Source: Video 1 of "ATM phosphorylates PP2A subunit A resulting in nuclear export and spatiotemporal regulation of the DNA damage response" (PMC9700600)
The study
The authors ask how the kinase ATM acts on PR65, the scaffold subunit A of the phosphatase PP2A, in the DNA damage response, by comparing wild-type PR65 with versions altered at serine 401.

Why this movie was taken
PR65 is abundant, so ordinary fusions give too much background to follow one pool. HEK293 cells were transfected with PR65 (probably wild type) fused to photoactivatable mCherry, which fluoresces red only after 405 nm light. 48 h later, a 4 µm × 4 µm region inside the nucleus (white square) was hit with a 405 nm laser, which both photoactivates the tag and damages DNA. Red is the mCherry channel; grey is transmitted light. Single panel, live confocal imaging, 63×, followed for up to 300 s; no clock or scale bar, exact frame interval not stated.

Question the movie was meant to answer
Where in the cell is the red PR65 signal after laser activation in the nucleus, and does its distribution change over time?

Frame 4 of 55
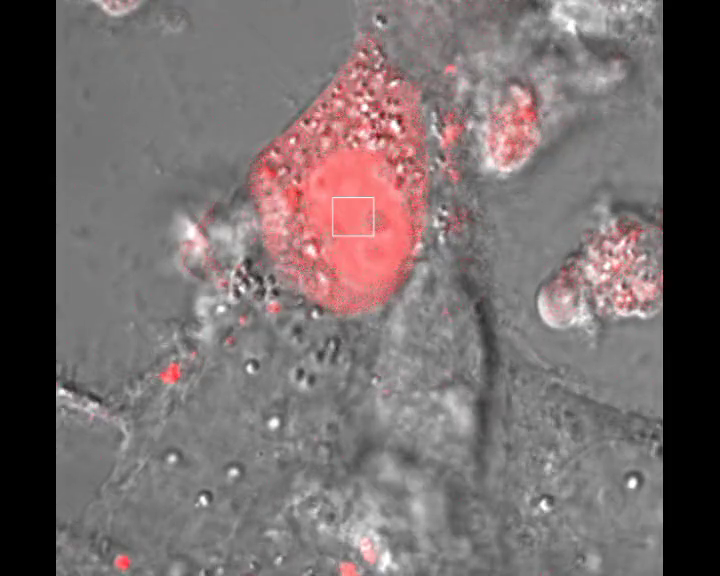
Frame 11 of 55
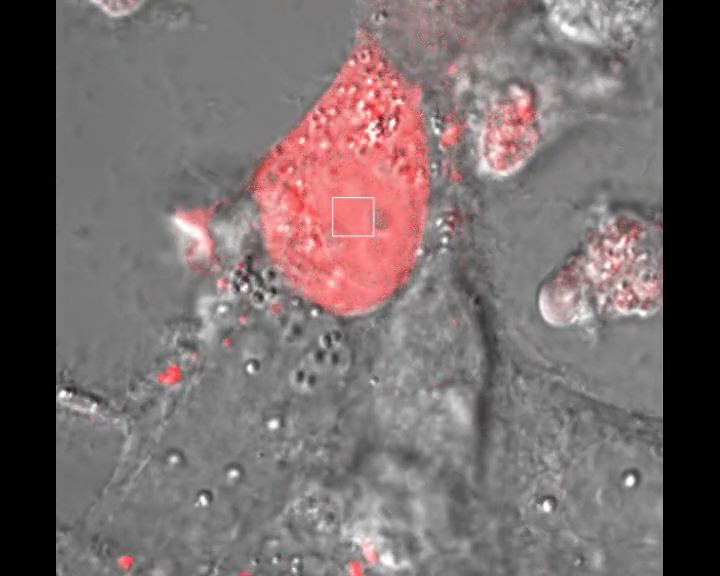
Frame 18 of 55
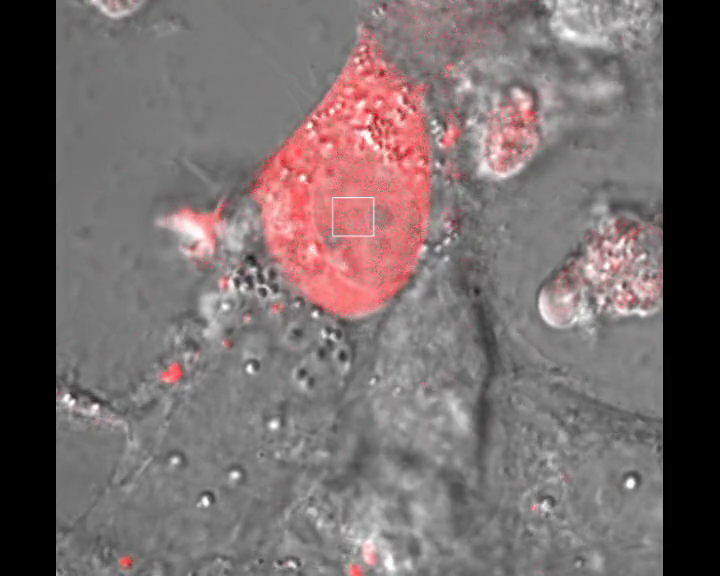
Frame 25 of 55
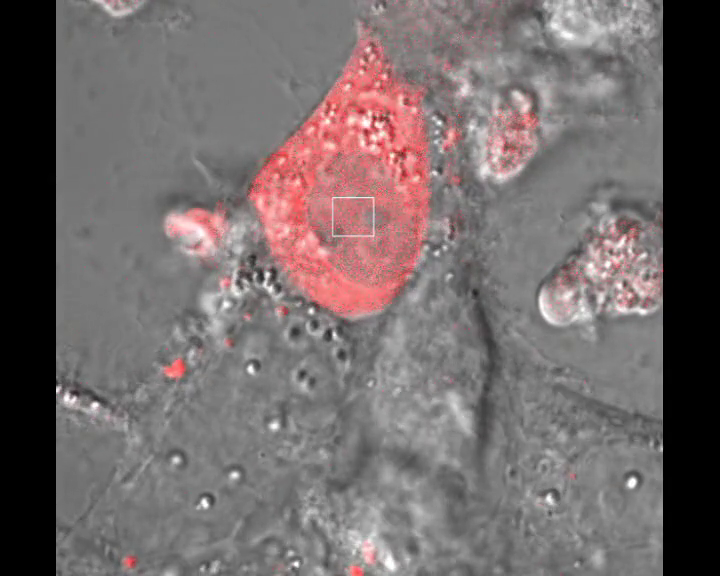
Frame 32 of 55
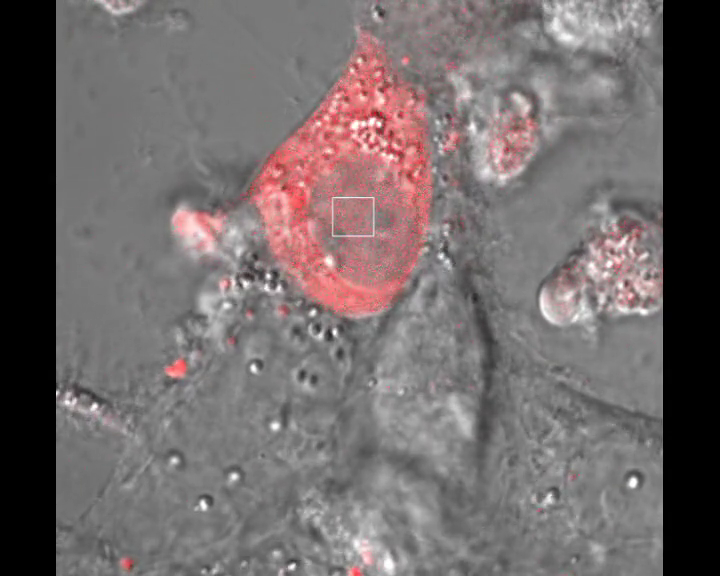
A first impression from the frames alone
PR65 leaves the nucleus past the point of equality, inverting its gradient. Frames: at frame 4 the activated PR65 mostly fills the nucleus. The cytoplasm then brightens, the nuclear border nearly vanishes around frames 11-14, and the nucleus becomes a sharply bounded paler oval by frames 18-25 that keeps paling relative to the cytoplasm. Established: passive exchange through pores slows as the two sides equalise, and a protein of about 90 kDa crosses pores slowly without a carrier. Inference: the overshoot points to net export, cytoplasmic trapping, or both. It could also reflect exchange of the activated pool back to a cytoplasm-rich resting distribution that has nothing to do with damage. This last reading deserves attention because activation and damage came from one pulse.

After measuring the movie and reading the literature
Activated nuclear PR65 ends up mostly in cytoplasm
In the one wild-type cell filmed, a phosphatase scaffold protein lit up inside the nucleus drains out until the nucleus is dimmer than the cytoplasm around it; the paper already shows this, and the movie cannot tell a damage response from the protein returning to where it normally sits.

PR65 is the scaffold of the phosphatase PP2A. Here a laser switches on a red tag inside one nucleus and may damage DNA in the same pulse. The first reader saw the red leave the nucleus and pass equality.

The tests that would give the cause (activation without damage, activation in the cytoplasm, leptomycin B, ATM inhibitor) cannot be run on these files, so cause remains untested.

The event itself is real in 1 of 1 wild-type cell. The displayed nuclear-to-cytoplasmic ratio is at least 1.65 at frame 4, reaches 1 at frame 15 and is 0.72 at frame 25. Between frames 10 and 19 the nucleus falls from 117 to 93 while the cytoplasm rises from 100.5 to 106.5; fading cannot do that. At equal cytoplasmic brightness the nucleus is 117 early and 73 later. Position and transmitted-light contrast hold. The final depth is uncertain: 0.37 as displayed, up to 0.77 with the hidden black levels tried.

Neither mutant cell crosses (0 of 2). S401A stays nucleus-rich; S401D is cytoplasm-rich from its first lit frame. Its further fall vanishes when an offset is allowed, so I no longer use it.

A two-compartment model with fading requires an unequal endpoint across all offsets and volume ratios tried (0.33-0.76; forcing equality gives rms near 15). That could be export, cytoplasmic retention or, if the black level is high, a smaller accessible nuclear volume; an endpoint of 0.8 then fits passably. The authors' L373A export-signal mutant (n=11) stays flat until about 170 s, which favours export.

Does damage trigger it? PR65-CRM1 proximity is already present in untreated cells, and damage marks without dye are nearly absent in two panels. But untreated MEFs in Fig. 6A look nucleus-rich, and radiation shifts PR65 there. I lean to return toward a resting distribution (about 55%, inference), with damage-triggered export at about 28% and unequal passive filling at about 14%.

The source paper already reports the event: Fig. 8B shows this cell going from bright to invisible to pale nucleus, and Fig. 6C draws the inversion. Its plotted ratios below 0.05 use cytoplasm chosen to be brighter than the nucleus and cannot show the crossing. CRM1 exclusion of other proteins is known, and unequal endpoints occur without export.

So: a real observation, already published, from one cell. What remains is a missing control, not a discovery.

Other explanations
1. Damage-triggered, ATM/S401-dependent CRM1 export (authors' reading), about 28%. For: S401A does not cross (1 cell; paper n=42 flat), L373A (n=11), leptomycin B after radiation in fixed MEFs (Fig. 6B), perinuclear CRM1 proximity after radiation (Fig. 7D). Against: activation and damage are one pulse; weak damage markers without dye; CRM1 proximity already present before radiation.
2. Passive equalisation with a smaller accessible nuclear volume, about 14%. For: with a hidden offset of 80 an endpoint of 0.8 fits passably (rms 3.1-3.8, against 1.4-3.2 free), so it is not excluded. Against: at offset 0-40 the fit is poor (rms 6.1-10.2), and S401A and L373A, of nearly the same size, behave differently.
3. Bleaching, focus, drift or display only, about 3%. Against: opposite-going compartments, matched-level pairs, stable position and transmitted light. For: heavy fading, early clipping.
Also seen: cytoplasm is already 74 against 122 in the first lit frame, so direct activation above and below the nucleus, or very fast escape, contributes (inference).

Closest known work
PMC9700600 (source, opened): nearest known; same cell, same event, called damage-triggered export. Left over: only the numbers for the crossing and the untested resting-distribution reading.
PMC6451007 (opened, passages): tubulin kept out of interphase nuclei by CRM1; same principle, other cargo, no nuclear photoactivation found in the passages.
PMC2688764 (opened, passages): ataxin-3 predominantly cytoplasmic with leptomycin-sensitive shuttling, including HEK293; fixed cells.
PMC2843706 (opened, passages): EGFP-LC3 keeps unequal N/C without active export; shows that unequal endpoints need not mean net export; opposite direction, photobleaching.
PMC4373099 (Mps1, not opened; search abstract): CRM1-dependent nuclear exclusion.

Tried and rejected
- S401D converging on the wild-type endpoint: withdrawn. With offsets 20, 40 and 80 its ratio goes 0.86 to 0.73, 0.87 to 0.82 and 0.90 to 0.89.
- 0.37 as a true concentration ratio: rejected, depends on black level.
- First model fit with volume ratio at its bound: replaced by a grid of offsets and volume ratios. Rate constants still vary about fivefold (0.025-0.125 per frame), so none is reported as a finding.
- Bleaching, focus or display as sole cause: rejected.
- S401A as proof of retention: not accepted; its nuclear signal falls about 20-fold and bleaching cannot be separated from slow loss into a large dim cytoplasm.
- Searches for PR65/PP2A shuttling or photoactivation gave only the source paper as directly relevant.

